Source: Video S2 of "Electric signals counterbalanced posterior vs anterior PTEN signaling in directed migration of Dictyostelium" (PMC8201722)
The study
The authors apply direct current electric fields to developed Dictyostelium cells of different genetic backgrounds, to test what the phosphatase PTEN does in cell migration in a field.

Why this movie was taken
It is part of the basic migration assay, in which wild-type cells, pten-null cells and pten-null cells re-expressing PTEN are compared. This movie shows the pten-null cells, starved and pulsed with cAMP before the experiment. Top panel: transmitted-light time-lapse without fluorescence; the printed + and - signs and arrow give the field direction, with the cathode to the right. Red dots and lines mark tracked cells and their paths. Bottom panel: composite plot of cell tracks, all starting at the origin, with black squares at the track ends; axes are in unspecified units. The matching figure uses 10 V/cm and 15 min tracks, and the methods give 20 s per frame, but neither field strength nor timing is stated for this file. No scale bar.

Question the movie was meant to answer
How do cells lacking PTEN move in an electric field, and does their movement have any directional relation to the field?

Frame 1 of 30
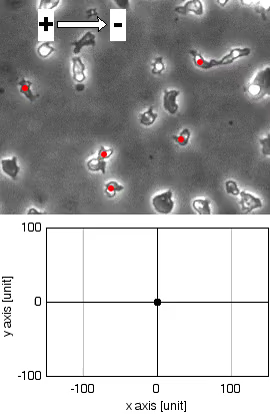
These starved, cAMP-pulsed Dictyostelium amoebae lack PTEN, the phosphatase that converts PIP3 back to PIP2. In wild-type cells, PI3K makes PIP3 at the leading edge, where it promotes branched actin and pseudopods, while PTEN clears it from the sides and rear, where myosin II contracts. Earlier chemotaxis work showed that pten-null cells keep PIP3 too long and too broadly, extend extra lateral pseudopods and move slowly. Developed wild-type Dictyostelium usually crawl toward the cathode. The experiment asks whether cells without this brake still move, and whether the field can bias where they go.

At this moment the population shows no common polarity. Several cells are broad and flattened with angular edges, others are compact with short projections pointing several ways, and a few are rounder and phase-bright, so probably thicker or less well attached. Two cells appear joined end to end in a long chain, perhaps through the adhesion that developed cells acquire, though a stretched single cell or incomplete division is possible. The ragged outlines fit poorly restricted protrusion, but a still image cannot show that PTEN loss causes them. Five cells are marked for tracking, and all tracks sit at the origin, so neither speed nor direction can be judged yet.

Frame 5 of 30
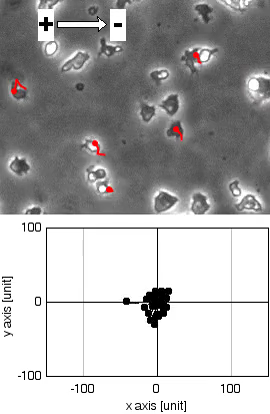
The pten-null cells are motile from the start, but they change shape far more than they travel. Most plotted tracks are still within about 20 to 30 units of the origin and fan out on all sides, apart from one cell some 40 units toward the anode, most of it gained early. Four of the five marked cells have edged anodally, yet with turns, and the fifth went back and forth, so the population shows no clear bias yet.

The large cell near the lower edge stays put while its outline sharpens into a corner, and other cells swap projections between sites. Protrusion is therefore active but poorly converted into displacement, probably because PIP3 spreading beyond one front lets pseudopods compete. Weak rear contraction or adhesion could also contribute, and PIP3 is not imaged here.

The long chain has shortened into a compact body, now with a dark and a phase-bright part side by side, which favours two touching cells without proving it.

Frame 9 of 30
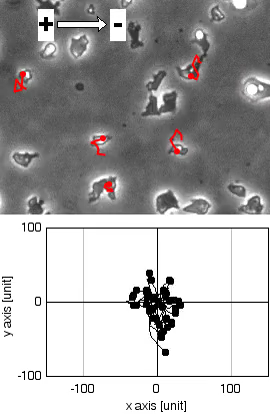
The pten-null cells are still exploring without a shared heading. As the tracks lengthen, their endpoints spread to both sides of the origin, roughly 30 units toward either electrode. The early anodal outlier has turned back, and two marked cells that had edged anodally now move partly cathodally, so that drift looks more like wandering than a field response.

Persistence differs between cells. Most double back, but one has followed a smooth path almost 70 units, mainly across the field, so losing PTEN does not abolish sustained crawling. Probably one pseudopod occasionally outcompetes the others for a while, without the field deciding which one wins. The large cell near the lower edge still reshapes its corners almost in place.

The body containing the tracked cell nearest the cathode has drawn out into two parts moving apart, strengthening the two-cell reading. Three central cells have come close together, so contact may also steer some turns.

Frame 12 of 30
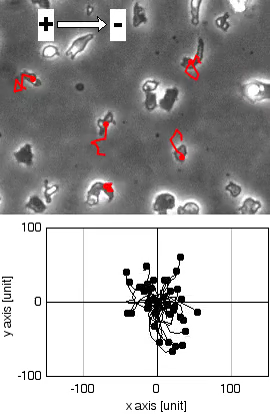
A faint cathodal lean is beginning to appear among the pten-null cells, although they still crawl in many directions. The farthest endpoint toward the cathode is now about 55 units out, against roughly 40 toward the anode. Several cells that had travelled mainly across the field have bent cathodally, including the persistent one, which has slowed. Other tracks still head anodally, so this could be chance or a weak bias on noisy, self-generated protrusion.

Some cells do establish a single axis: one untracked cell near the anode end has stretched from a compact shape into a spindle, oblique to the field. The marked cell near the lower edge stays pressed against a paler neighbour, a separate cell that it met a few frames earlier, and the two together remodel an arched outline almost in place.

The joined pair has come apart. The untracked partner elongated and pulled away, drawing out a thin tether that is now gone, and the tracked cell then turned back the same way. Opposing traction probably broke the link, but adhesion and late, traction-driven division both remain possible.

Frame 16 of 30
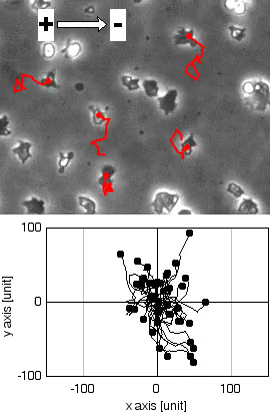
The pten-null cells keep crawling, and the cathodal lean has strengthened somewhat without becoming a shared heading. About seven endpoints now lie more than 40 units toward the cathode, the farthest about 65, against one at about 50 toward the anode. Steering is loose even among these leaders: several persistent cells ran cathodally, then turned to move mainly across the field, and the longest track, now over 90 units across the field, gained only about 40 cathodally. If the field biases these cells, it does so weakly and does not lock their fronts.

Cell axes are short-lived too. The spindle near the anode shortened progressively and is now round and phase-bright. The tracked cell nearest the cathode stretched along the field with protrusions at both ends, then gathered anodally with several pointed projections. This looks like rival fronts pulling until one wins, as unrestricted PIP3 would allow, though weak rear contraction would also fit.

The marked cell near the lower edge finally parted from its paler neighbour, then elongated and moved away across the field. These two had met as separate cells earlier, so this is a contact breaking and not a division, and the contact may have helped hold the marked cell in place.

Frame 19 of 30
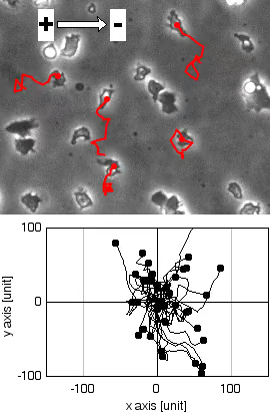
The pten-null population now leans still more clearly toward the cathode. The farthest plotted endpoint is about 85 units cathodal, against under 60 anodal, and about ten tracks exceed 40 units cathodally while only one does so anodally. Steering remains loose: the cathodal leaders also drift far across the field, and one track has left the plot. The field probably tilts the competition between pseudopods, so directional sensing may partly survive without PTEN.

Individual cells still lose their axis. One marked cell turned anodally and nearly closed its loop, while an untracked cell stretched into a spindle, then became an arch with two prongs, as if its front had split. The round cell near the anode spread flat again, so its rounding was reversible. The large pale cell at the lower edge resolved into two adjoining bodies, through either separating neighbours or late division.

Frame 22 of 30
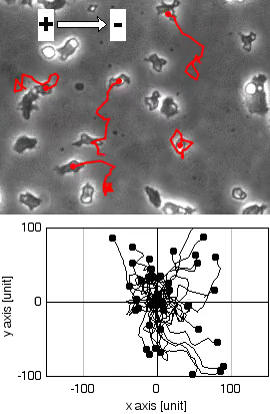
The cathodal lean persists, mainly because some cells now convert their wandering into runs along the field. Two of the tracks farthest across the field bent and gained about 25 to 30 units almost straight toward the cathode, the leader reaching about 90, while the farthest anodal endpoint barely advanced, to about 60. Late turns like these fit a weak field signal that biases pseudopod choice over time without PTEN, but a third neighbouring track turned slightly anodally.

Speed and steering look separable. The marked cell near the lower edge, long nearly stationary, stretched into a spindle along the field and ran quickly the wrong way, toward the anode, in one nearly straight burst. These mutants can therefore polarise and crawl efficiently; what often fails is probably the choice of front.

The marked cell that had almost closed its loop still hardly moves. At the lower edge, the adjoining bodies pulled apart into a dark spindle and a pale cell, again leaving division possible.

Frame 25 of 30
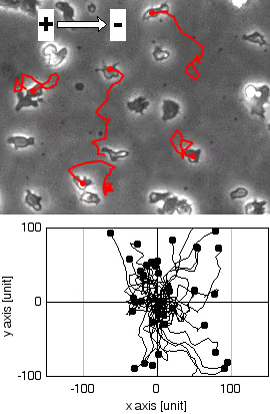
The pten-null cells are still leaning cathodally as a group, but individual fronts remain easy to replace. About ten visible endpoints lie more than 40 units cathodal, the farthest near 95, against one anodal at just over 60. Two cells on the anodal side have turned back cathodally, while some cathodal leaders have stalled or veered across the field, so the bias persists without tightening.

The marked cell that ran toward the anode shows how a run ends: its spindle folded into a broad arch with two arms, and it then turned sharply across the field and partly cathodally. A new pseudopod probably displaced the old front, as poorly confined PIP3 would allow, although a neighbouring cell close by could also have influenced the turn.

The looping cell has broken out toward the cathode, so its stall was temporary. The other three marked cells end up heading anodally, one after a brief cathodal turn. The one nearest the anode does so beside a larger, dark, many-armed neighbour that crawled up to it and has stayed in contact, so contact may be competing with the field there.

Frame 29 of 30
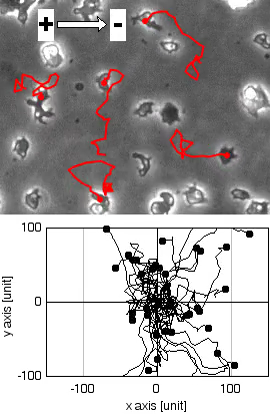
The pten-null cells keep their cathodal lean, and the gap is widening: roughly a dozen endpoints now lie more than 40 units cathodal, the leader near 125, against two anodal, the farther just under 70. Random wandering would spread both sides alike, so this supports weak directional sensing without PTEN, although the movie has no field-off comparison and some tracks have left the plot.

The formerly looping cell ran almost straight toward the cathode while staying compact and many-pointed, so a single stretched front is not required for a directed run. Its untracked neighbour also advanced cathodally while switching between forked, spindle and curved shapes. The field may therefore bias which pseudopods survive rather than fix one front.

Others remain poorly steered. The marked cell nearest the anode reversed and made little net travel while touching its dark neighbour, and it is this neighbour that throws out arms in several directions, so rival protrusions and cell contact are hard to separate here. The two upper marked cells still edged anodally. The lower marked cell continued obliquely cathodally alongside a pale neighbour, so contact may be guiding it.

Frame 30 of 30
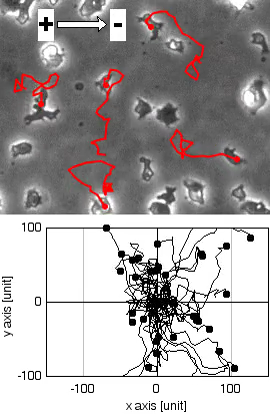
The pten-null cells end the movie motile and weakly biased toward the cathode, but not aligned. About ten visible endpoints lie more than 40 units cathodal, three lie that far anodal, and many remain near the origin. Between 20 and 40 units the anodal side even holds more endpoints, so the lean rests on the longest runs and is not shared by the whole population.

Reorientation continues to the end. The upper marked cell reverses from its anodal drift, and the cathodal runner keeps going while its many-pointed body lengthens roughly along its path, so a stretched axis can follow a run already under way. The marked cell nearest the anode moves mainly across the field, still touching its dark neighbour. The long arms spread to either side probably belong to that neighbour, so they cannot be read as rival fronts of the marked cell.

PTEN therefore appears dispensable for crawling and probably for some field sensing, while fronts are poorly held. Whether PTEN loss itself weakens speed or steering needs the wild-type and rescued cells, and the bias itself needs a field-off control.

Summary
Starved *Dictyostelium* amoebae crawl by extending actin-rich pseudopods and retracting the rear. In wild-type cells, PTEN removes PIP3 from the sides and rear, helping one front dominate. Without it, these cells crawled but often changed fronts. Times are given as frames because this file's interval is not stated.

By frame 9 the cells had scattered about 30 units toward either electrode, reshaping more than they travelled. A faint cathodal lean appeared by frame 12 and grew: endpoints more than 40 units cathodal rose from one at frame 12 to about seven at 16 and ten at 19, against one anodal throughout. Directed runs still collapsed: one marked cell ran anodally by frame 22, then folded into an arch and had turned by 25. Another nearly closed a loop, then ran cathodally from about frame 25 to 30. By frame 30, about ten visible endpoints lay over 40 units cathodal and three anodal. Competing pseudopods, probably sustained by poorly confined PIP3, could explain this loose steering. PIP3 and myosin were not imaged here, but in a companion movie of pten-null cells in a field the PIP3 reporter PH-Crac outlines much of a many-lobed cell.

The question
Pten-null cells move along winding, individually variable paths, and the population leans only weakly toward the cathode. The leader reaches about 125 units against about 70 anodally, but between 20 and 40 units anodal endpoints are at least as common, so a few long runs carry the lean. The five marked cells crawled paths roughly two to ten times longer than their net displacement. By frame 30 two had net cathodal displacement, one had moved strongly anodally, and two had moved mainly across the field.

The companion movies show how weak this is. On identically labelled axes and after the same number of frames, visible endpoints average about 75 units cathodal in wild-type cells and about 80 in rescued cells, against about 13 here, and almost none of the controls end anodally. If field and timing match, PTEN loss strongly weakens steering without stopping movement. Several tracks leave the plots, so these values are approximate, and without field-off cells the small residual lean cannot firmly be assigned to the field.

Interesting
1. Efficient running and correct steering look separable. One marked cell made a nearly straight anodal run (frames 19–22), while another ran cathodally with a compact, many-pointed body. The field may bias front choice rather than power movement; other mutants also separate direction from speed in fields (PMC6679393). Confidence is moderate, from few cells. Reversing the field while imaging PIP3 and F-actin would test whether fronts switch.

2. Some sensing may survive, and it emerged late. Wild-type and rescued cells already lean cathodally by frame 5, whereas pten-null cells show no lean until about frame 12. A constant small bias may only gradually exceed wandering, so confidence in a true delay is low. Pulsing ptenA-null cells with cAMP raises a second PTEN-like protein, lpten, and may restore chemotaxis in steep cAMP gradients (PMC4172592); it could support the residual lean here, which is a guess. Testing cells lacking both proteins, with field-off controls, would tell.

3. Contacts repeatedly accompany stalls and turns. The marked cell near the lower edge hardly moved while touching a neighbour (frames 8–13) and left after they parted; the marked cell nearest the anode made little headway beside a dark, branched neighbour from frame 22. The lower pair met as separate cells, so its parting was not division. The pair that drew out a tether (frames 9–12) was joined from the start, so late, traction-driven division remains possible there. Confidence in contact is high, in its effect on steering low. Sparse plating and nuclear and membrane markers would test both.

